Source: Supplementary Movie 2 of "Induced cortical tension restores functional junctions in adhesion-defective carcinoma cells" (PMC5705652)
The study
The authors work with human colon carcinoma cell lines that associate loosely and do not build normal cell-cell junctions. They treat the cells with chemical compounds, including drugs that act on microtubules, and examine cell contacts, the cytoskeleton and cell shape. Nocodazole blocks microtubule polymerization.

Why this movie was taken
It is the long-term follow-up of nocodazole treatment. HT29 cells are filmed side by side: left panel, control without nocodazole; right panel, with 10 µM nocodazole, added just after imaging began, so the earliest frames of the right panel precede the drug. The images are greyscale transmitted light (the methods describe differential interference contrast optics for this kind of imaging), with no fluorescent marker. One frame every 5 min for 24 h. Text under the right panel gives treatment and time. Cyan and yellow arrows were added by the authors to point out example cells. No scale bar is visible in the frames checked.

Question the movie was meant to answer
How do the shape, contacts and behaviour of the cells compare over a day with and without nocodazole?

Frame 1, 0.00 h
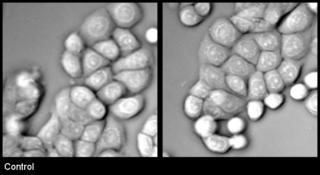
HT29 colon carcinoma cells grow here as small islands on a flat substrate. In a normal colon epithelium, E-cadherin and its catenins join neighbouring cells to a contractile actomyosin cortex, and tight junctions seal them near the apex. In these carcinoma cells that assembly is incomplete, so they touch without forming a properly joined sheet. Microtubules carry cargo, support cell shape and build the mitotic spindle. In other cells, their loss also frees the Rho activator GEF-H1, which raises myosin contractility. Nocodazole therefore tests whether removing microtubules changes cortical tension and contacts, and over a day it should also stall dividing cells in mitosis.

Both populations start in a comparable state, the right one still before drug. Most cells are spread and low, with nuclei and nucleoli visible through thin cytoplasm. Neighbours meet along distinct, fairly straight or gently curved borders, but the islands have uneven outlines and a dark cleft separates some cells near the top of the drug-side island. Contact is therefore present, though transmitted light cannot show whether junctions are organised at it. Bright, rounded cells sit at the margins of both islands; they are tall and weakly spread, and could be mitotic, loosely attached or dying. Their presence before treatment means that rounding alone cannot later be credited to nocodazole.

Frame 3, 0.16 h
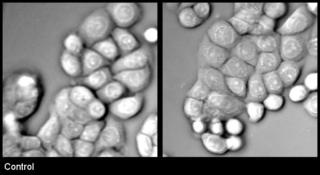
At the lower margin of the drug-side island, a tall rounded cell has probably just divided. It was one large sphere, then became two smaller bodies with irregular blebs on their outer sides, and these have now smoothed into two compact, separate rounded bodies. This fits cytokinesis, in which a contractile actomyosin ring splits the cell and, in other cultured cells, the polar cortex often blebs briefly before the daughters stabilise. Apoptotic fragmentation remains possible, since transmitted light shows no chromosomes and the two bodies look small for the parent. Near the top of the same island, cells also become irregular and then rounder, with borders rearranging next to the former cleft; this could be another division.

No treatment label has appeared, so these changes probably precede nocodazole and show rapid cortical remodelling at baseline. If this is mitosis, it required a working spindle. Most interior cells stay spread and in contact. In the control, the main island changes little, while the tall clump beside it loses its ragged projections and becomes smoother.

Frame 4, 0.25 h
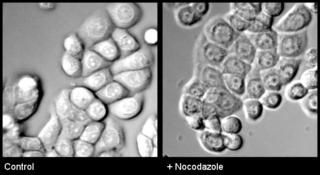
Nocodazole is now on the cells, but the island has not yet visibly reorganised: the cells keep their positions, neighbours and largely their outlines. Nucleoli and borders switch contrast together across the whole drug panel, which indicates a focus shift at drug addition, not a cell response. In other cells, dynamic microtubules depolymerise within minutes at this dose, so loss may already be under way, with any contractile response still to come.

The new focus refines the first note. At least two of the rounded marginal cells contain a nucleus with a nucleolus, so they are probably interphase cells that are poorly spread, not mitotic ones. A thin lamella also shows along the island's free edge, so cells there remain attached and spread. The two small bodies at the lower margin persist, pressed against neighbours, without obvious further fragmentation, which modestly favours daughters over apoptosis.

The control cells do not change visibly. Their panel sharpens and brightens at the same moment, but cell outlines and contacts hold, so a sudden change of contrast here says nothing about the cells in either dish.

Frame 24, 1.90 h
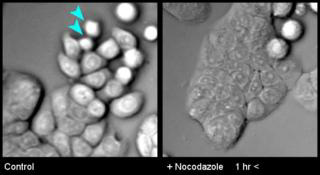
The nocodazole-treated cells flatten and merge into a cohesive colony, mostly within the first half hour of drug. Between about 0.25 and 0.8 h, the separately bulging cells along the lower margin sink into the sheet or join one rounded lobe, still set off by a cleft, and most borders become faint although nuclei remain visible. A focus change adds to the flattened contrast but cannot explain the new outline. This speed favours rearrangement of existing adhesion and cytoskeletal proteins over new synthesis. In other cells, microtubule loss releases GEF-H1, which activates RhoA (PMC7399486), and in a companion recording of HT29 cells myosin light chain gathers into bright clusters within minutes of drug, so raised actomyosin tension is the likely cause. The small marginal bodies apparently join this mass, so apoptosis now looks less likely.

Not every cell is drawn in. Beside the former cleft, two spread marginal cells with visible nuclei leave the sheet and become spheres, one by 0.41 h and the other by 0.66 h. Two neighbours rounding so soon suggests contraction outrunning adhesion more than mitotic entry.

In the control, the main island stays a loose set of distinct cells. Several round up, opening gaps, and the arrowed cell divides roughly half an hour after rounding, so its spindle works. The neighbouring control clump also compacts into a smooth dome, showing that these cells can do this without drug.

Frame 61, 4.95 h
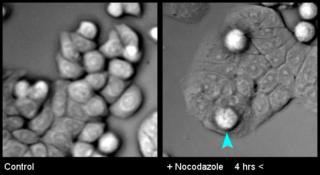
The nocodazole-treated colony is now extending its cohesion and flattening, while cells that enter mitosis stall. Its protruding lower lobe is drawn into the common outline by about 3.5 h, and the neighbouring island, barely touching at first, flattens and joins it along a nearly straight free edge. Borders near this junction become straight, suggesting tension carried through adherens contacts, probably by actomyosin, though small dark clefts remain at 4.95 h.

One cell within the colony rounds by 2.4 h and another, arrowed, by about 4 h; neither divides. The first has stayed round for about 2.5 h, against roughly half an hour for the control cell, which fits spindle-checkpoint arrest without microtubules. Straight borders converge on it, so it probably stays anchored to its neighbours.

In the control, one daughter respreads by 2.4 h, the other after about 3.5 h. The control dome also loosens into distinct cells, so its compaction was transient, unlike the treated colony's.

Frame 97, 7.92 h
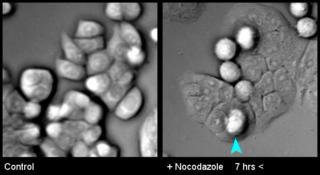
The treated colony stays flat and cohesive but now loses cells from its plane as they round one after another, probably on entering mitosis without a spindle. A central cell rounds from about 5.4 h and a free-edge neighbour by 5.9 h, retracting from the margin; another follows by 6.9 h. Their withdrawal opens a notch that adjoining cells have not filled, so the smooth common outline was less stable than the last note implied. The rounded cells remain in a chain touching the colony, suggesting they lose substrate adhesion before all cell contacts. The first stalled cell has been round for about 5.5 h and the arrowed one for about 4 h, neither dividing, which strengthens the case for checkpoint arrest.

In the control, by contrast, a cell round at 6.4 h appears as two by 7.4 h, and its neighbour becomes two-lobed by 7.9 h, both probably dividing. The control island also splits as contacts give way, while the adjoining clump blebs and then recompacts into a dome.

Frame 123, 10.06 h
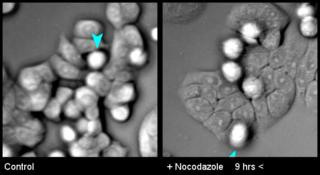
The treated colony keeps its flat, cohesive sheet while its mitotic cells remain stalled. The arrowed cell, round for about 6 h, has not divided but now sits at the colony's lower margin, probably squeezed outward as spread neighbours close in around it. Below the chain of rounded cells, neighbours meet along sharper, straighter borders, consistent with tension across their contacts, although focus also affects border clarity. That cohesion has limits: from about 9.7 h a cell in the upper lobe retracts, and by 10.06 h clefts open beside it. It may be entering mitosis, but it is not yet round.

In the control, a marginal cell rounds by 8.25 h and becomes two by 8.99 h; one daughter then rejoins the island. The newly arrowed control cell has stayed round for at least 1.4 h without dividing, so half an hour was too narrow a benchmark for normal mitosis. The central clump loosens into distinct cells and short chains, showing again that its compaction is reversible, while the tall clump beside it spreads.

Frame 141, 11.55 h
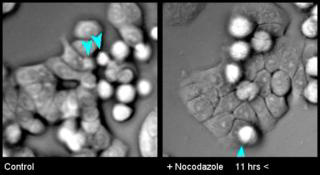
The treated colony keeps tightening as a sheet while more of its cells leave the spread state without completing division. The cell retracting in the upper lobe rounds up by about 10.8 h and joins the chain of rounded cells, supporting mitotic entry. In the adjoining island, two flat cells become bright spheres between about 11.1 and 11.55 h, so rounding has spread beyond the first colony. An interior cell becomes plump and oval by 11.55 h and may follow. Around it, neighbours meet along sharper, straighter, polygonal borders, as expected if actomyosin tension is balanced across adherens contacts. The arrowed cell has now been round for about 7.5 h, still undivided.

In the control, the arrowed cell elongates at 11.46 h and is two cells by 11.55 h, after about 2.8 h round, and one daughter already lies against the island. The 2.5 h stall noted at 4.95 h was therefore not diagnostic on its own; the later, longer stalls are stronger evidence. Meanwhile the right-hand clump breaks into separate round cells between 10.56 and 10.80 h, probably by rapid cortical contraction overcoming weak adhesions, whereas central control cells press together.

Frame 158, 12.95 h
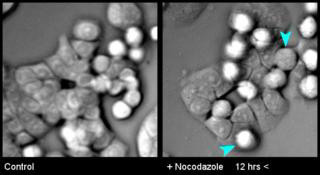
The treated colony tears where more cells leave the spread state. Between 12.45 and 12.70 h, a cell in its lower-left part rounds up and neighbouring contacts part within about 15 minutes, opening clefts that persist. The cells around it become plumper, as if released from stretch. Cortical tension probably exceeded adhesion locally, so the "tightening" I described at 11.55 h was not lasting stability. The oval interior cell does round, as suspected, and a newly arrowed neighbour rounds by 12.95 h. Mitotic entry is likely but unproven, since the oval cell still showed a nucleus-like centre around 12.2 h. The first arrowed cell remains undivided after about 9 h.

In the control, one arrowed daughter blends into the island by about 12.4 h, while the other enlarges and flattens against its neighbours, consistent with mitotic exit. A scattered round cell probably divides by 11.79 h; the round cells then link into a chain, with a flat interface between the last two by 12.45 h. Their earlier separation was therefore reversible.

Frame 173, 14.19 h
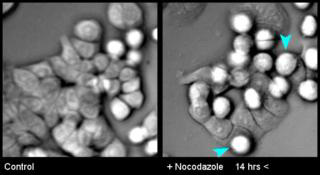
The treated colony keeps losing its spread core as more cells round up, and remaining contacts transmit the resulting pull. Two cells in the polygonal patch between the chain and the newer arrowed cell leave the sheet in succession: one is rounded by 13.53 h, and a neighbour goes from flat to nearly spherical between 13.53 and 14.02 h. Mitotic entry without a spindle is likely. Another rounded body emerges beside a stalled sphere of the chain from about 12.9 h; each is nearly as wide as the original sphere, so a hidden cell rising beside it fits better than division. The left lobe changes abruptly between 13.77 and 14.02 h, its broad flat part contracting into two plump, adjoining bodies while the cell above is left stretched into a narrow strip. This probably reflects cortical contraction with some substrate attachment persisting; mitosis is less certain there.

The lower arrowed cell remains undivided after about 10 h. The formerly oval interior cell becomes notched from 13.36 h, but this could be blebbing or abortive furrowing and does not establish division. Lower-right cells stay spread and joined.

In the control, the chained cells broaden their flat interfaces and the island's central gap narrows, so its contacts are currently extending.

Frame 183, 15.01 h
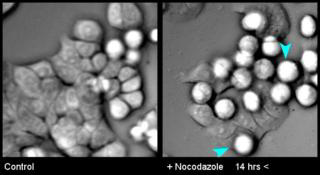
The treated colony is now sorting into spheres and a flattened remnant. In the left lobe, the two plump bodies stay paired until about 14.85 h; by 15.01 h the upper one is a separate sphere and the lower has flattened with its nucleus visible. Only the upper cell probably entered mitosis; the lower seems to be an interphase neighbour that recoiled, then respread as the pull relaxed. A dim interior cell also becomes taller and rounder. The notched cell smooths back into one sphere, so its notch was a bleb or failed furrow, not division. The lower arrowed cell remains undivided after about 11 h. The lower spread cells still hold together beneath the spheres.

In the control, the island's gap nearly closes and its upper edge smooths as a pointed marginal cell broadens into its neighbours, so cohesion can grow without drug. At the lower right, rounded cells abruptly become many-lobed by 14.85 h. This suggests violent blebbing; apoptosis is possible, but a nearby clump earlier blebbed and recovered.

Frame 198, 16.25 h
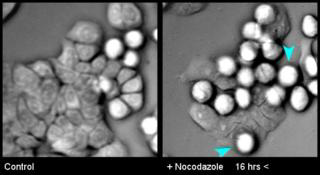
The treated colony holds a partial balance: most spheres remain unspread and interphase cells reclaim substrate in the left lobe, but the upper lobe still loses spread cells. In the left lobe, the cell left as a narrow strip spreads thinly again, as expected if the neighbour's pull has relaxed. In the upper lobe, part of the flat margin pulls in abruptly at about 15.67 h and is a full sphere by 15.92 h, probably entering mitosis without a spindle. The lower flat cells stay joined, and the lower arrowed cell remains undivided after about 12 h.

Stalled does not mean quiet. The longest-rounded sphere, at the top of the chain, becomes two-lobed by 15.18 h and then separates into two bodies, one of which breaks into small irregular pieces. Only one sphere was visible before, but the pair together looks bulkier than it was, so a hidden cell emerging is likelier than division; blebbing or abnormal cleavage remains possible. The dim interior sphere develops a straight line across it from 15.67 h without changing its outline; this could be a cortical fold, a flat cell interface or abnormal cleavage.

In the control, the many-lobed cells smooth into round bodies by about 16 h, making apoptosis less likely. A marginal cell broadens over its neighbour, extending contact. Borders sharpen across the island, partly through focus.

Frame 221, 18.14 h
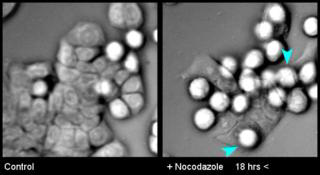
The treated colony loses more of its spread fraction, so the balance I described at 16.25 h was temporary. The flat lower-left cell keeps its spread shape until 17.15 h and is a detached-looking sphere by 17.48 h, probably entering mitosis without a spindle. It seems to be the neighbour that respread around 15 h, which suggests that its first contraction was not mitotic. The last flat cell of the upper lobe also shrinks beside the spheres.

The dim interior sphere, long crossed by a line, breaks up abruptly between 17.81 and 18.14 h; a smaller, brighter body and blurred blebs replace it between its neighbours. Violent blebbing, apoptosis or abnormal cleavage fits better than normal division. A sphere at the right becomes dimmer and rougher, which could be early mitotic slippage or decline. The lower arrowed cell remains undivided after about 14 h.

In the control, a cleft opens at 17.81 h and a round cell occupies it by 18.14 h, probably mitotic, showing that rounding also breaks contacts without drug.

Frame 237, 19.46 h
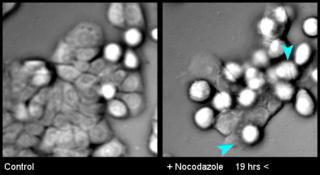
The treated colony's last broad flat region starts to pull in. Its lower cells stay thin behind a straight free edge until about 19.22 h; by 19.46 h the leftmost has become a plump polygon with sharp borders, and the edge bows inward between attached ends. Actomyosin tension along a margin held by remaining adhesions would explain this, although mitotic entry could drive the left cell. The lower arrowed cell remains undivided after about 15 h.

The dim, rough sphere at the right turns pear-shaped and brightens again without spreading, so the slippage suggested at 18.14 h now looks less likely. Near it, a sphere crossed by a line becomes notched around 18.80 h, then smooths into one body, so such lines need not mean division.

In the control, the round cell broadens and the cleft beside it narrows. A neighbour balls up within about 5 minutes at 18.56 h, then flattens again by about 19.1 h against a cell that already lay beside it. It does not become two, so this looks like a brief cortical contraction with loss of spreading, not a division.

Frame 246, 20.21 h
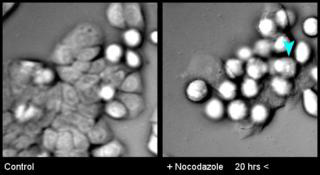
The treated colony's lower flat region collapses as its leftmost cell leaves the sheet. That cell turns from a plump polygon into a rough-surfaced sphere between 19.46 and 19.63 h. It stays round, so mitotic entry, which I offered as the alternative at 19.46 h, now looks likelier than edge tension alone. At the same time the lower arrowed sphere is carried inward, undivided after about 16 h, and the margin breaks from a smooth arc into a stepped, ragged edge. Contraction probably pulled through remaining contacts, leaving only a small flat remnant.

A pointed process then lengthens beyond the arrowed sphere into a frayed fan by 20.21 h, and thin lamella appears near the right-hand spheres. An interphase cell beneath probably makes the fan, since actin can drive spreading without microtubules; early slippage of the sphere is less likely because it remains fully round.

In the control, the left-hand cleft closes and a plump cell beside it becomes two-lobed by 19.79 h, possibly dividing, while the island stays spread and joined.

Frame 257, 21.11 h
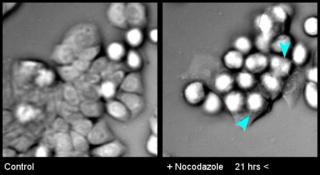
The treated colony's last central flat cells are squeezed down as contraction gathers the remaining colony into a tighter cluster. Their edge is stepped at 20.21 h, becomes a smooth, taut line by about 20.6 h, and then draws inward as a thick cord, leaving almost no flat area by 21.11 h. The lower spheres move toward the others as it shortens, so contacts still transmit pull, probably from actomyosin. The fan's tip retracts while thin lamella remains under the lower spheres, supporting a spread cell beneath them. The lower arrowed sphere remains undivided after about 17 h.

Not all spheres stay smooth. One in the upper lobe dims and roughens from about 20.5 h, the cell at the upper arrow becomes many-lobed, and its neighbour becomes two-lobed. Blebbing, early slippage, decline or overlapping cells could explain these changes; none shows completed division or respreading.

In the control, a lower marginal cell rounds by about 20.6 h, while the island stays spread and joined.

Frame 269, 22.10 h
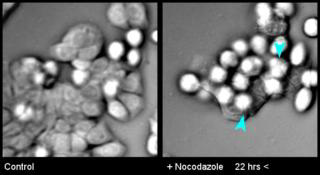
The treated colony's remaining interphase cells push back out beneath the spheres, so the squeezing I described at 21.11 h was a reversible contraction, not a final collapse. The thick cord gives way to lobed lamella around the lower arrowed sphere by 21.61 h, then to a thin sheet with a taut edge by 22.10 h; another thin cell broadens toward the right-hand spheres. Actin-driven spreading probably does this without microtubules. The lower arrowed sphere stays round and undivided after about 18 h, so the sheet probably belongs to a cell under it.

Contacts remain uneven: the upper lobe draws away as a sphere between it and the main cluster joins the latter. A dim, granular body comes clearly into view in that lobe by 21.94 h as the spheres over it shift. It is probably the flat cell that shrank there by 18.14 h, still attached and partly uncovered, although a slipping or declining cell cannot be excluded.

In the control, a cell rounds abruptly by 21.77 h and a gap opens beside it. Across the gap, a cell at the edge of the upper-left clump that was already rounded pulls apart into two bodies by 22.02 h, through division or blebbing, while most of the island stays joined.

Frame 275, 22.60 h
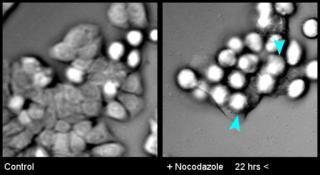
The treated colony's thin interphase cells keep remodelling beneath the spheres. The sheet below the lower arrowed sphere draws in to a narrow, taut point by 22.60 h, while thin cytoplasm bridges the gap toward the right-hand spheres, its edge running straight to them from about 22.35 h. Actin-driven spreading and actomyosin pull probably alternate, so the re-spreading I described at 22.10 h was again only local and temporary. The right-hand spheres separate, but the lower one stays attached to the bridge. The upper arrowed cell loses its lobes and becomes a smoother, dimmer dome without flattening, which favours blebbing over fragmentation; early slippage remains possible. The lower arrowed sphere is undivided after about 18.5 h. The granular body in the upper lobe persists, its fate unresolved.

In the control, the two bodies at the edge of the upper-left clump draw back into one rough mass by 22.60 h, which fits blebbing or contraction better than division. The gap between that clump and the newly rounded cell stays open. Below the clump, a bright, many-lobed mass comes apart at 22.19 h into distinct bodies; division and the parting of pressed-together neighbours are both possible.

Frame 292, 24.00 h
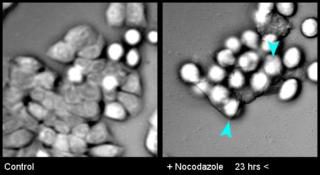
The treated colony ends as stalled spheres tethered to a few thin cells, but the longest-arrested arrowed cell finally loses its shape. It stays round to about 23.26 h, turns angular by 23.51 h and is wedge-shaped, then notched, at the colony's corner by 24.00 h, undivided after about 20 h. Early mitotic slippage could soften its cortex, but blebbing or deformation by the taut sheet around it fits too, since it has not respread.

The granular cell in the upper lobe remains flat and attached, with a ragged margin, and ends only slightly broader. This favours a live cell, probably in interphase, over decline. The upper arrowed cell stays tall and becomes rounder, so slippage there looks less likely. Contacts still bridge to the right-hand spheres.

In the control, the upper-left clump flattens and joins the cells below it, and the left-hand bright cells respread by about 23.3 h. A narrow cleft still separates the clump from the cell that rounded at 21.77 h, so cohesion is extensive but incomplete. Two spheres beside the island have also stayed round and undivided, one since about 10.7 h and one since about 12 h. Long rounding can therefore occur without drug, at least in cells that have left the sheet, and is not proof of mitotic arrest by itself.

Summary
HT29 cells balance adhesion, substrate spreading and cortical contraction, and microtubules influence that balance while also building the mitotic spindle. Both islands began as distinct, loosely joined cells. Within about half an hour of nocodazole most treated cells flattened and merged into a smoother colony, while two marginal cells rounded off it. By about 5 h the sheet had drawn in its lower lobe and a neighbouring island, probably through actomyosin tension transmitted across contacts. Myosin, RhoA and cadherin were not imaged here.

From about 2.2 h, and especially after 5.4 h, more treated cells rounded one after another and most stayed round, probably arrested in mitosis. Their departure tore the sheet around 12.5 to 14 h. The area of tall, bright cells rose from about 1% of the field at 1.9 h to about 10% by 18 h, leaving mostly spheres joined to a few thin cells that alternately contracted and spread. One arrowed cell, round from about 4 h, stayed undivided for about 20 h, deforming only after 23.3 h.

Control cells rounded, divided and often respread, although a few detached spheres stayed round for 12 h or more. Their clumps compacted and loosened repeatedly, and much of the island was joined, with small gaps, by 24 h.

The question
The movie answers this partly. Nocodazole first makes the cells flatter and more cohesive, as 7.92 h against 0.00 h shows, while the control at 7.92 h remains split into distinct cells. The effect on shape then reverses for most cells: spheres multiply at 14.19 h and dominate at 20.21 and 24.00 h, although many stay clustered or tethered. Control cells keep dividing and end in a more continuous island, so late cohesion alone does not distinguish the treatments. Junction assembly, tension and mitotic state cannot be seen without markers, and one field per condition leaves the generality open.

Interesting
First, rounding cells pulled on or released neighbours: a strip-like cell left by contraction near 14 h respread by about 16 h. Mitotic entry may mechanically disrupt a tense sheet. I am moderately confident; imaging chromatin, E-cadherin and myosin, with laser cuts at contacts or G2 arrest by CDK1 inhibition, would test it.

Second, one rounded cell lasted about 20 h without dividing, and few stalled cells clearly slipped or died, although slippage and death compete to end such arrests in other lines (PMC3006339). The spindle checkpoint may be unusually durable here. Prolonged rounding is clear, but arrest is inferred, and two control spheres also stayed round and undivided for about 12 to 13 h; a chromatin reporter, cyclin B levels and MPS1 inhibition would test it.

Third, control clumps compacted and loosened without drug, with compact domes at about 1.9 and 7.9 h. Cells may already have contractile and adhesive machinery that microtubules keep variable. The shape changes are clear, the mechanism is speculative; RhoA and microtubule reporters, with ROCK inhibition or E-cadherin depletion, would test it.

